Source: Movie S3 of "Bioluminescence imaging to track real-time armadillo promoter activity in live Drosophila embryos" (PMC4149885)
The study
The authors build a luciferase reporter for the promoter of armadillo (arm, the fly β-catenin gene) and film its light output in living Drosophila embryos from fertilized egg onward, with and without drugs that act on Wnt signalling.

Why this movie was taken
It belongs to the drug tests. An arm::ELuc transgenic egg was soaked for 5 min in 3 mM D-luciferin with 2 μM BIO (6-bromoindirubin-3-oxime, a GSK-3β inhibitor), then covered with silicone oil. Top panel: bright field. Bottom panel: bioluminescence from the ELuc reporter, in rainbow pseudocolour from violet (360) to white (40,000 camera units). Anterior is left and dorsal is up, going by the matching figure. Stated protocol: one image pair every 5 min (4.5 min bioluminescence exposure) for 22 h, 60× objective. The printed clock starts at 00:00 but is cut off in the last frame, so the end time is unsure. Scale bar 100 µm in the matching figure.

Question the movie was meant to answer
In an embryo treated with BIO, where and when does the arm reporter give light, how does its level change over time, and what does the embryo look like in bright field?

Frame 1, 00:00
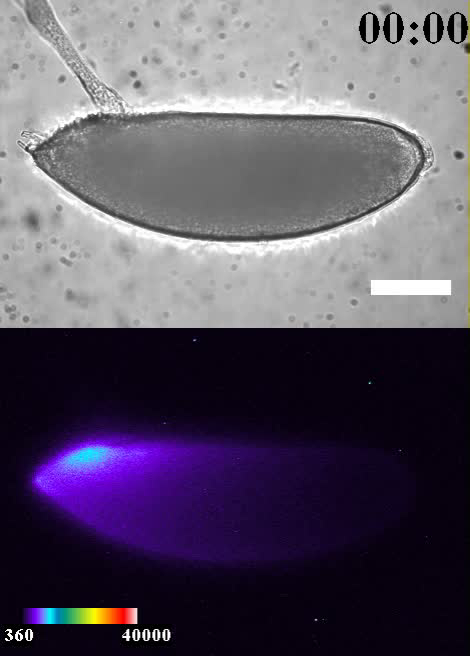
The subject is a *Drosophila* egg still in its shell: the micropyle protrudes at the anterior tip, and a dorsal appendage rises from the anterodorsal chorion. Inside, yolk makes the core opaque, while a paler granular rim lies beneath the envelope. No cell outlines, furrows or segments are resolved, so the embryo is probably at an early, possibly syncytial stage, when nuclei divide in shared cytoplasm.

Armadillo, the fly β-catenin, links cadherin to actin at adherens junctions and carries the Wingless signal to the nucleus. Without Wingless, GSK-3β (Shaggy) helps mark free Armadillo for destruction. BIO should block that kinase and stabilise Armadillo protein. ELuc, however, reports arm promoter activity, so any BIO effect on the light must act through transcription, directly or by altering development. Light also requires luciferin, oxygen and ATP.

The egg already emits: ELuc light peaks in an anterodorsal patch near the appendage base, at about a quarter of the intensity scale, and fades to almost nothing posteriorly. Maternally supplied reporter mRNA or enzyme could give such early light, since zygotic transcription is limited at first. The study's two companion movies, however, show no comparable light at their start on a scale that ends at 6,500 rather than 40,000 units, so this egg is unusual if camera settings match. The gradient could reflect localised enzyme, but easier luciferin or oxygen entry through the anterior shell could also produce it.

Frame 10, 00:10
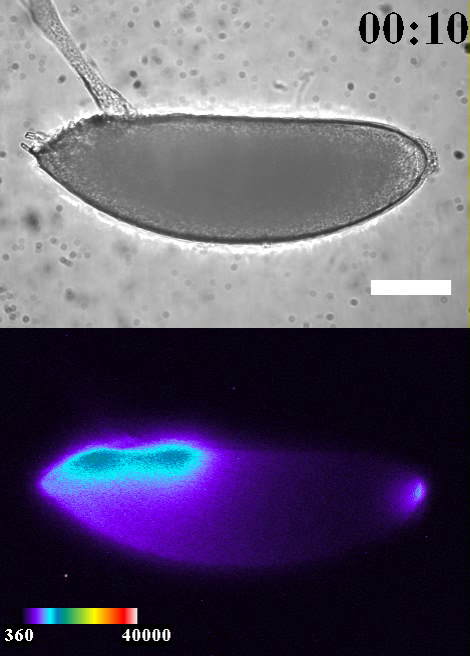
The egg's ELuc reaction speeds up within 10 minutes, and unevenly. At 00:05 a faint extension reached back along the dorsal margin from the first patch. By 00:10 it holds a second peak behind the appendage base about as bright as the first, and a small separate spot has lit at the posterior pole. The dorsal posterior half and most of the belly stay dim.

This is probably too fast for a new round of arm transcription, translation and enzyme accumulation. More likely, enzyme already present is gaining luciferin or oxygen. The posterior spot lies just inside the knob on the rear of the shell, where *Drosophila* chorion carries an aeropyle for gas exchange, so local entry fits. Localised enzyme, for example in posterior pole cytoplasm, could also contribute. Bright field shows no new furrows or cells, so no visible morphogenesis explains the rise. Without an untreated egg here, BIO cannot be credited.

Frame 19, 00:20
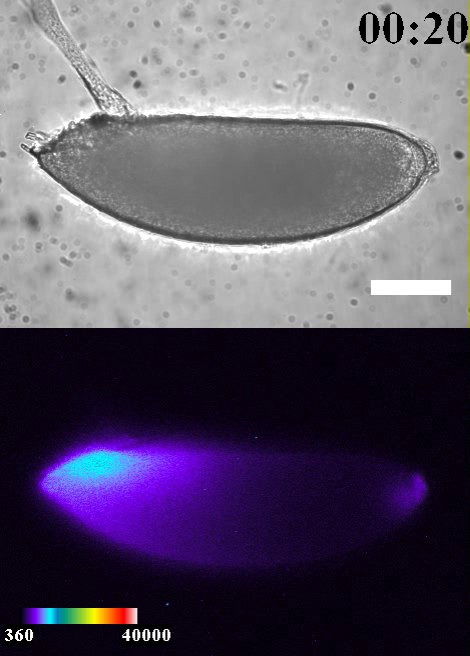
The egg's burst of ELuc light was a brief pulse. By 00:15 the second dorsal peak behind the appendage base has collapsed into a weak shoulder and the posterior spot has faded. By 00:20 the anterodorsal patch has dimmed a little more, though it is still the brightest region.

Loss within one 5-minute exposure is too fast for arm promoter shutdown, because enzyme already made should outlast its transcription. More likely the reaction conditions changed: local luciferin, oxygen or ATP fell, or product inhibited the enzyme after an initial flash. This weakens my earlier idea of steadily improving substrate entry, since a lasting gain should have kept the new sites bright. The persistent anterior patch still fits either more enzyme or better supply there.

At the posterior pole the granular cytoplasm appears to draw slightly inward, its inner outline now clearer beneath the envelope. This may be early cortical contraction, but no cells or furrows are resolved. Nothing here points to BIO.

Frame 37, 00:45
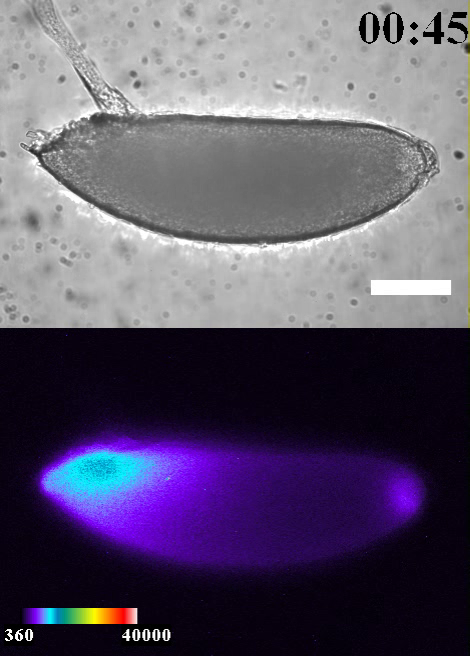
The egg's ELuc output now climbs slowly and steadily at both ends, unlike the earlier flash. The anterodorsal patch rises from about 00:30, its centre moving further up the intensity scale while its glow spreads ventrally and backward. The posterior glow stays weak until about 00:30, then strengthens from a faint smear against the shell into a rounded spot slightly inside the pole. The middle stays dim.

A sustained rise over 15 to 25 minutes leaves room for translation of maternal reporter mRNA, though gradual luciferin penetration would look similar. New zygotic transcription is possible but cannot be separated from these. The inward posterior shift fits less well with aeropyle entry alone; enzyme-bearing cytoplasm probably moved or gathered there, as cytoplasm streams during early cleavage in *Drosophila*.

The posterior inner outline has become less distinct as granular cytoplasm seems to refill the pole, so any contraction was temporary, unless focus drifted. No cells or furrows are resolved, and without a control BIO's contribution remains unknown.

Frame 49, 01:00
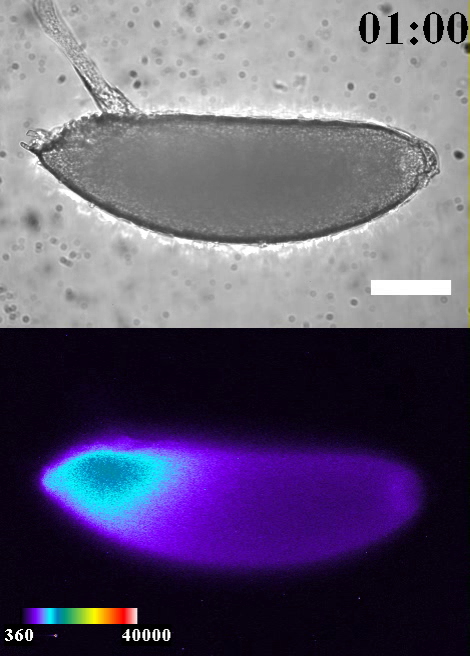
The egg's two ends now separate: anterior ELuc output keeps climbing while the posterior spot proves to be another pulse. That spot loses about half of its excess over the surrounding cytoplasm between 00:45 and 00:50, and is only a faint glow at the pole by 01:00, so I was wrong to call its rise steady. Promoter shutdown cannot explain so quick a loss, because existing enzyme would persist. Enzyme-bearing cytoplasm may have dispersed, or local oxygen, luciferin or ATP may have dropped.

Anteriorly, the core rises to about a third of the intensity scale, and it widens backward and ventrally while staying beneath the appendage base. This lasting gain fits translation of maternal reporter mRNA or continuing luciferin entry, with any zygotic contribution unresolved. Light also rises gently through the middle, probably from wider enzyme activity plus anterior light scattered by yolk.

The embryo shows no clear furrows or cells in bright field, so no visible morphogenesis accompanies these changes, and BIO's part remains untested.

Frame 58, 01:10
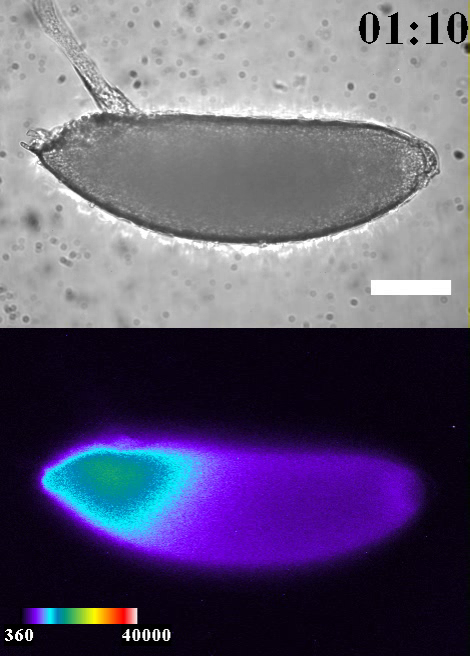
The embryo keeps raising ELuc output at its anterior end, in two similar steps at 01:05 and 01:10. The core climbs from roughly a third of the intensity scale to about two fifths, and the bright zone now reaches the anterior tip and spreads further ventrally and backward. This gain has lasted some 40 minutes without collapsing, so enzyme is probably accumulating there, for instance from maternal reporter mRNA, though zygotic transcription cannot be excluded.

The steep fall toward mid-egg weakens anterior luciferin entry as the sole cause: a small molecule should probably diffuse through much of the egg in this time, whereas a large enzyme made locally would spread more slowly. Yolk barriers or uneven oxygen and ATP could still hold the pattern.

The middle and posterior pole brighten only slightly, the middle partly from scattered anterior light. Bright field shows no furrows or cells, so this rise precedes any visible morphogenesis. BIO's effect remains unresolved.

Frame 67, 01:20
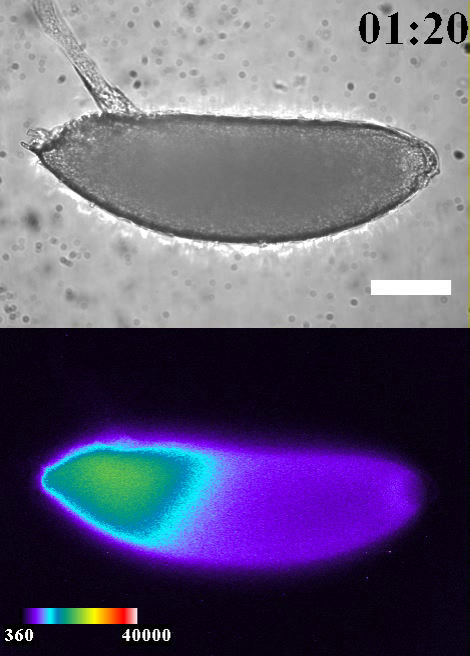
The embryo's anterior keeps gaining ELuc output at a steady pace, with similar steps at 01:15 and 01:20 that carry the core from about two fifths to nearly half of the intensity scale. The peak stays beneath the appendage base while the rest of the egg brightens only slightly. The bright zone's edge advances roughly 30 µm backward, but a fixed gradient gaining strength would do the same, so the spreading in my earlier notes need not mean that enzyme moved.

Fifty minutes of rise still fits translation of reporter mRNA, probably maternal. In other work, however, maternal armadillo mRNA is broadly distributed, so promoter activity alone does not readily explain so steep an anterior bias; locally better luciferin, oxygen or ATP supply remains a serious alternative.

The posterior pole shows only a weak glow, with no new pulse. Bright field shows no resolved cells or furrows, so visible morphogenesis does not drive the increase. BIO's contribution remains unresolved.

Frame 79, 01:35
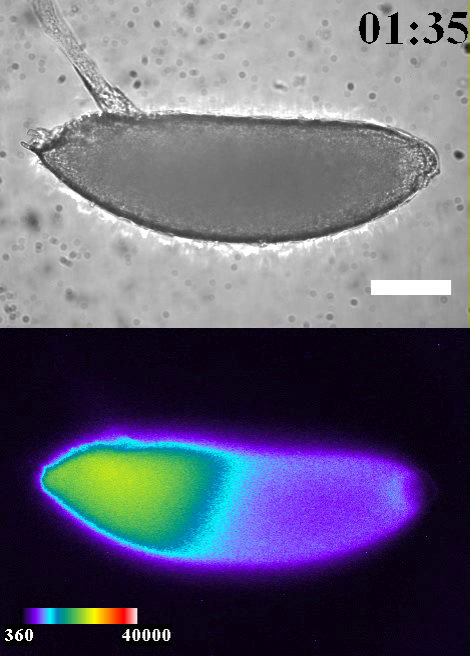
The embryo's anterior continues to gain ELuc output at about the same pace, its core passing from nearly half to somewhat over half of the intensity scale, with its peak still beneath the appendage base. A steady rise lasting about an hour favours accumulating active enzyme over a substrate flash, although slow luciferin entry remains possible and maternal and zygotic reporter mRNA cannot be separated.

The rest of the egg now brightens more noticeably. The posterior pole regains a weak glow, clearest at 01:35; because it exceeds the dimmer region in front of it, scattered anterior light alone cannot explain it. In the posterior half, the dorsal and ventral margins also outshine the yolky centre, probably because enzyme and ATP lie in peripheral cytoplasm or because yolk absorbs deeper light. Earlier posterior pulses collapsed, so this one may not last.

Bright field still resolves no furrows or cells, and BIO's role remains untested.

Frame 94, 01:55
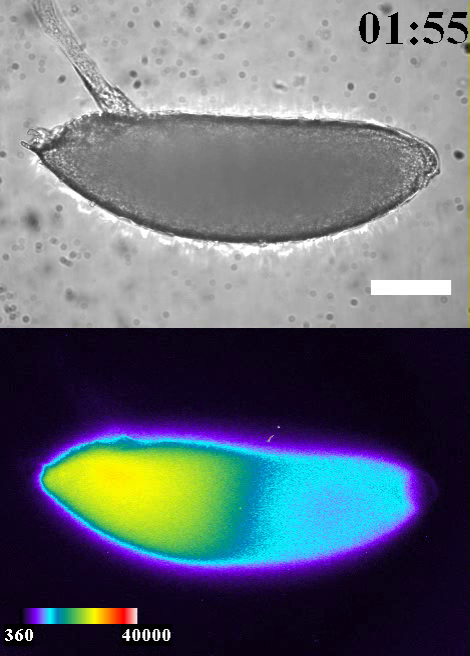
The embryo now raises ELuc output along its whole length, and the posterior half gains proportionally faster than the anterior. The anterior core climbs from just over half to nearly two thirds of the intensity scale, whereas the posterior half goes from about a sixth to about a quarter. Scatter from the anterior would scale with its source, so it cannot account for that larger relative gain; the posterior must be producing more light itself.

The posterior pole did not collapse as in its earlier pulses. Its glow held and merged with the brightening cytoplasm around it, while the posterior yolky centre lagged behind the margins. This fits enzyme building up in peripheral cytoplasm from broadly distributed reporter mRNA, though slow luciferin entry from the surface, or absorption by yolk, would give a similar pattern.

The anterior peak stays beneath the appendage base. Bright field still resolves no furrows or cells, and BIO's contribution cannot be judged.

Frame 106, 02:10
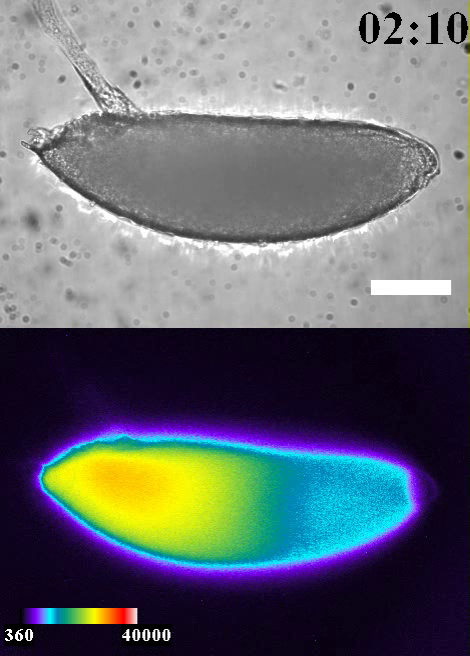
The embryo keeps accumulating ELuc activity along its length, and the middle now gains most: just behind mid-length, output climbs from about a third to over two fifths of the intensity scale. The posterior rises from about a quarter to 30%, still proportionally faster than the anterior core, which goes from somewhat under two thirds to about 70% with its peak beneath the appendage base. The two-fifths level has moved roughly 40 µm backward, so a bright front is advancing from the anterior.

The posterior yolky centre, dim beside its margins at 01:55, largely catches up by 02:00. Simple absorption by stationary yolk should have preserved that contrast, so my earlier yolk explanation weakens; enzyme or luciferin probably spread inward, or local production increased there. From 02:05 the pole and dorsal posterior cytoplasm run slightly ahead of the ventral side, a difference too small to assign to patterned arm transcription.

This gain without collapse fits continued translation of widespread reporter mRNA, with zygotic transcription an increasingly plausible contributor but not separable from slow luciferin entry. Bright field still resolves no cell outlines or furrows, so developmental stage and BIO's effect remain uncertain.

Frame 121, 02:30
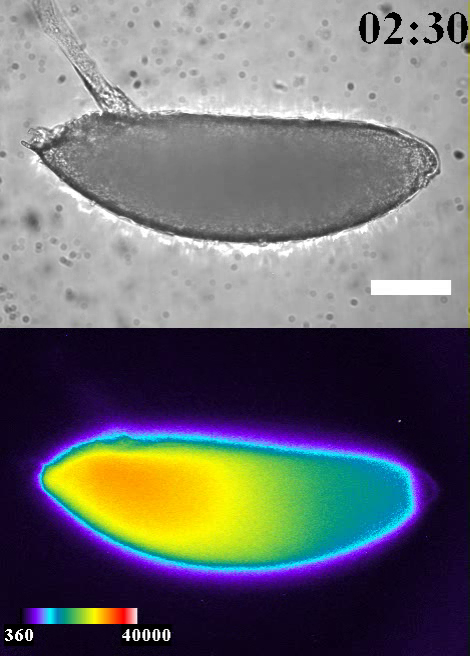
The embryo's fastest ELuc gain continues in its middle, moving backward while the anterior slows. Just behind mid-length, output climbs steadily from about a third to nearly half of the intensity scale, and the posterior goes from 30% to about 35%. The anterior core edges only slightly above 70%, but its high zone broadens backward beyond the appendage base, and the two-fifths level advances about 80 µm toward the rear. Scatter from so slowly brightening a core cannot explain the middle's larger gain.

Either enzyme is mixing backward, or it is being made throughout while the anterior nears a balance of synthesis, turnover and substrate supply. The separate posterior-pole peak has merged into a smooth decline toward the rear, which favours mixing or widespread production over a persistent local source. Zygotic transcription probably contributes more with time, but remains unseparated.

Bright field shows no furrows or cells after 2.5 hours. The shell is unlikely to be hiding them: in the study's two companion movies, filmed through intact chorion, a pale blastoderm rim and then a head furrow show within about the first two and a quarter hours. This embryo is therefore younger, slower or arrested; a companion egg that developed does not by itself make BIO the cause.

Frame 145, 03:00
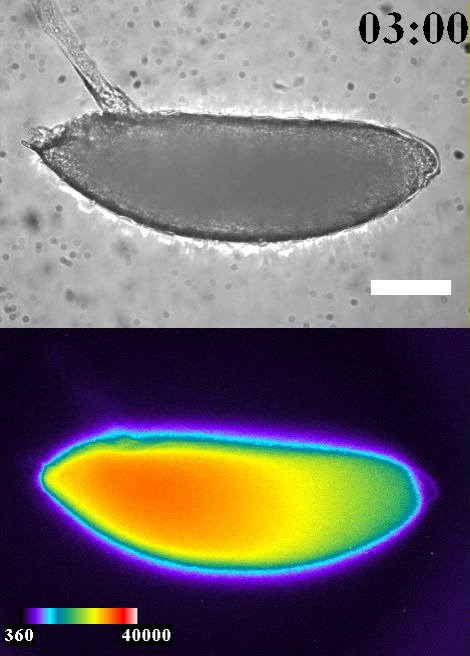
The embryo is evening out its ELuc output from front to back while the total keeps rising. The region just behind mid-length climbs from about half to nearly two thirds of the intensity scale and the posterior from about a third to nearly half, while the anterior core gains only a few percent, to about three quarters.

The peak itself slides roughly 40 µm backward, leaving the appendage base where it had stayed for over two hours. A fixed gradient gaining strength cannot do this, and privileged luciferin or oxygen supply near the appendage becomes a less convincing cause. Enzyme is probably mixing backward by diffusion or cytoplasmic streaming, or mid-egg production is overtaking the anterior. Mixing alone would drain the front, so active enzyme must still be increasing; widespread zygotic arm transcription could contribute, as could slow luciferin entry.

The embryo still shows no resolved cells or furrows, so neither its stage nor BIO's contribution is clearer.

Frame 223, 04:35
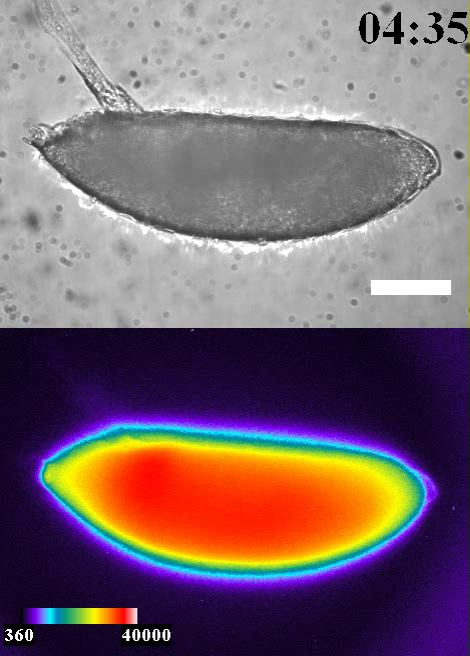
The embryo has filled its front-to-back ELuc gradient, then reorganised. Until 03:50 the posterior catches up, from about half to about 70% of the intensity scale, while the anterior core also rises to about 87%. Mixing alone would drain the front, so active enzyme must still be increasing; widespread zygotic arm transcription probably contributes by now, though slow luciferin entry is not excluded.

By 04:05 the broad peak has slid back to about two fifths of egg length and slightly ventral. Between 04:05 and 04:15 the core dips slightly and the anterior tip drops by about a quarter, too quickly for promoter shutdown. From 04:25 the core recovers and splits into a new anterodorsal focus just behind the appendage base and a broad ventral-posterior maximum, while the tip stays dim.

Coarse granules appear along the posterior ventral side by 04:05, gather into a patch by 04:20 and move forward by 04:35, within a shell that stays still. Yolk or tissue is therefore moving, and enzyme is probably carried with it. Gastrulation is one possible cause, but no furrow is resolved; abnormal yolk flow, with or without BIO, remains possible.

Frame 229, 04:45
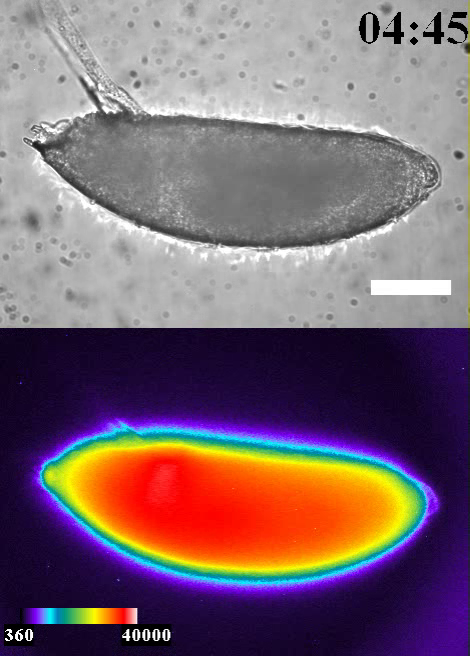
The embryo's interior keeps flowing, and ELuc light is redistributed forward with it. The patch of coarse granules leaves the ventral middle and, by 04:45, forms an upright band about a third of the way back from the anterior tip, roughly 100 µm forward in 10 minutes. The ventral maximum follows, merging with the anterodorsal focus, which intensifies to above 90% of the scale and slips slightly backward. The vacated ventral-posterior region dims a little.

This paired movement strengthens the idea that enzyme is carried with yolk or tissue, since arm transcription could hardly relocate so fast. Redistributed ATP, luciferin or yolk opacity could also contribute. The anterior tip stays dim, so the returning light collects behind it.

The band lies near where the cephalic furrow forms in other embryos, so gastrulation is possible, but no infolding is resolved. At 04:40 a second strand appears beside the appendage and the rear of the egg drops about 12 µm, so the egg rolled slightly; rolling alone would not move granules lengthwise. BIO's role remains untested.

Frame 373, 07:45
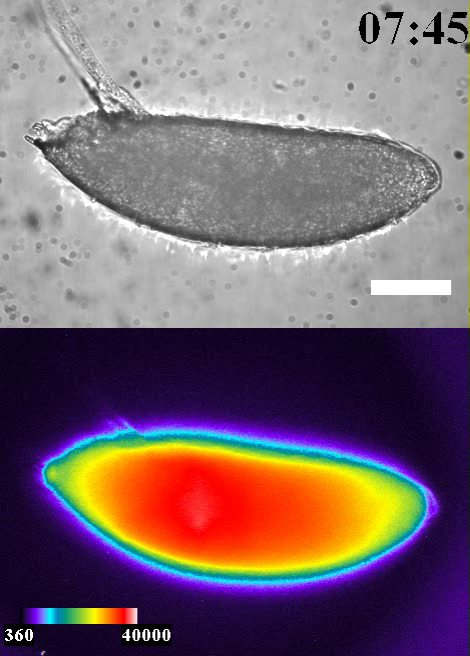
The embryo's ELuc output stops its general rise and contracts toward the interior. The core, above 90% of the scale, broadens until about 05:55 and then narrows without dimming much, while both ends fade gradually, each by roughly a tenth over the three hours. Two hours of slow decline allows enzyme turnover to outrun synthesis, so reduced arm transcription is possible, but dwindling luciferin, ATP or oxygen beneath the oil would look similar.

The coarse-granule band rebounds backward by about 50 µm within ten minutes, by 04:55, then settles roughly 30 µm behind its most forward position. The brightest region slides backward by about 40 µm at the same time, so yolk and light again move together. Afterwards the bright core sinks slowly, about 40 µm ventrally by 07:45, and granules spread through the formerly smooth middle, leaving the band faint. Yolk is therefore mixing, probably carrying some enzyme with it.

That reversal and dispersal weaken my cephalic-furrow suggestion. No furrow or segment is resolved here, whereas the study's two companion embryos show a head furrow within about two and a quarter hours through similar shells. Arrested or abnormal development becomes more likely; BIO could contribute, but this egg alone does not show it.

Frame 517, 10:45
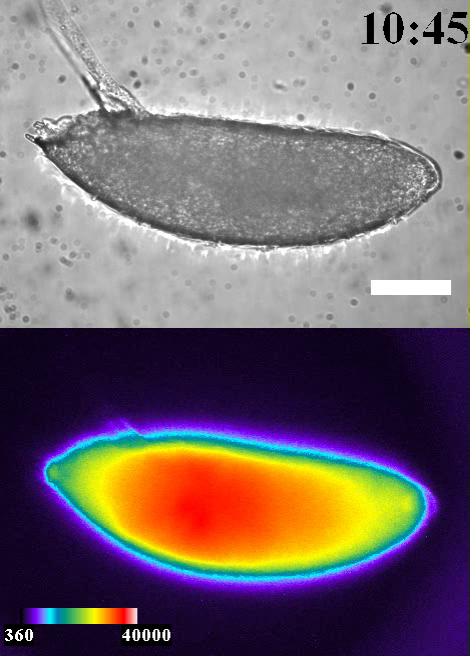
The embryo's ELuc output is declining slowly, with no pulse or large rearrangement. Over three hours total light falls by about 3% an hour, and the core slips from above 90% to just under 90% of the intensity scale, its brightest spot shrinking almost in place into a small ventral point. The anterior end fades fastest, about 4% an hour, whereas the posterior end loses little more than the core. Enzyme turnover slightly outrunning synthesis would fit, as would falling luciferin or oxygen; reduced arm transcription cannot be separated from these. Strong light still requires ATP, so metabolism has not failed.

From about 10:30 to 10:45 the posterior pole forms a faint local peak, slightly brighter than the region ahead of it. This runs against the general decline, suggesting local enzyme or oxygen supply, possibly through the aeropyle.

Granules remain scattered through the egg, but no furrow, germ band or segment appears. Arrest is now more likely. In other work, translation proceeds in unfertilised eggs without zygotic transcription (PMC2965385), so an unfertilised egg translating maternal reporter mRNA could also look like this, which weakens my appeals to zygotic transcription. BIO remains untested as a cause.

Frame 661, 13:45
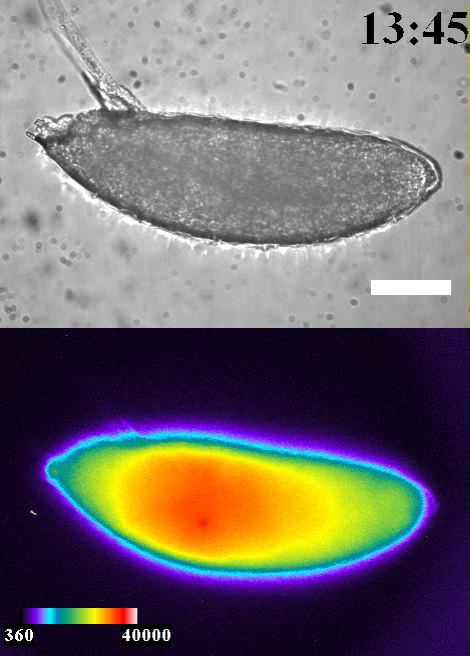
The embryo keeps losing ELuc output slowly and without pulses, now at about 4% an hour overall. The core falls from just under 90% to a little over 80% of the intensity scale, while both ends lose proportionally about twice as much, the posterior going from about 60% to about 50%. Enzyme turnover outrunning synthesis, or falling luciferin or oxygen, would still fit, and the light alone cannot show that the arm promoter has shut down.

The posterior-pole peak is gone by 11:00–11:15, so it lasted only about half an hour, and the lasting supply through the aeropyle that I suggested is now less likely.

A compact focus about 10–15 µm wide stands out ventrally and stays almost fixed for hours. Its excess over the adjoining core grows until about 12:40 and then begins to shrink, so dimming around it is not the whole reason it shows. Freely diffusing enzyme should disperse over this time, so the focus probably holds bound, enclosed or locally made enzyme; a clearer optical path through yolk is another possibility. Bright field shows no matching structure.

Granules barely rearrange, so bulk yolk flow has largely stopped. With no furrow or segments visible, arrest or lack of fertilisation remains likely, and BIO's role unproven.

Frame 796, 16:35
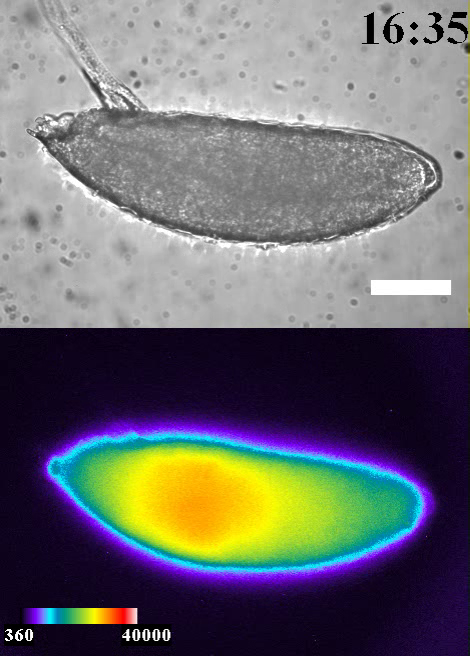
The embryo loses ELuc output smoothly but clearly faster than before, at about 6% an hour overall against 4% in the preceding three hours. Its core falls from just over 80% to slightly above 70% of the intensity scale, while the posterior drops from about 50% to about 40%, a larger proportional loss, and the anterior end also fades faster than the core. Enzyme decaying at one rate everywhere would dim all regions by the same fraction, so the core probably still has some synthesis, or the ends have less luciferin, oxygen or ATP. Falling arm transcription remains possible but unproven.

The compact ventral focus weakens by 14:40, is barely detectable by 15:10 and is gone by 15:40, while the core around it dims only slightly. Whatever kept that activity concentrated did not last: bound or enclosed enzyme probably dispersed or became inactive. A changed optical path is possible, though the granules show no matching shift.

Granules scarcely move, and no furrow, segment or muscle twitch is visible. Arrest or lack of fertilisation still fits, without showing that BIO is responsible.

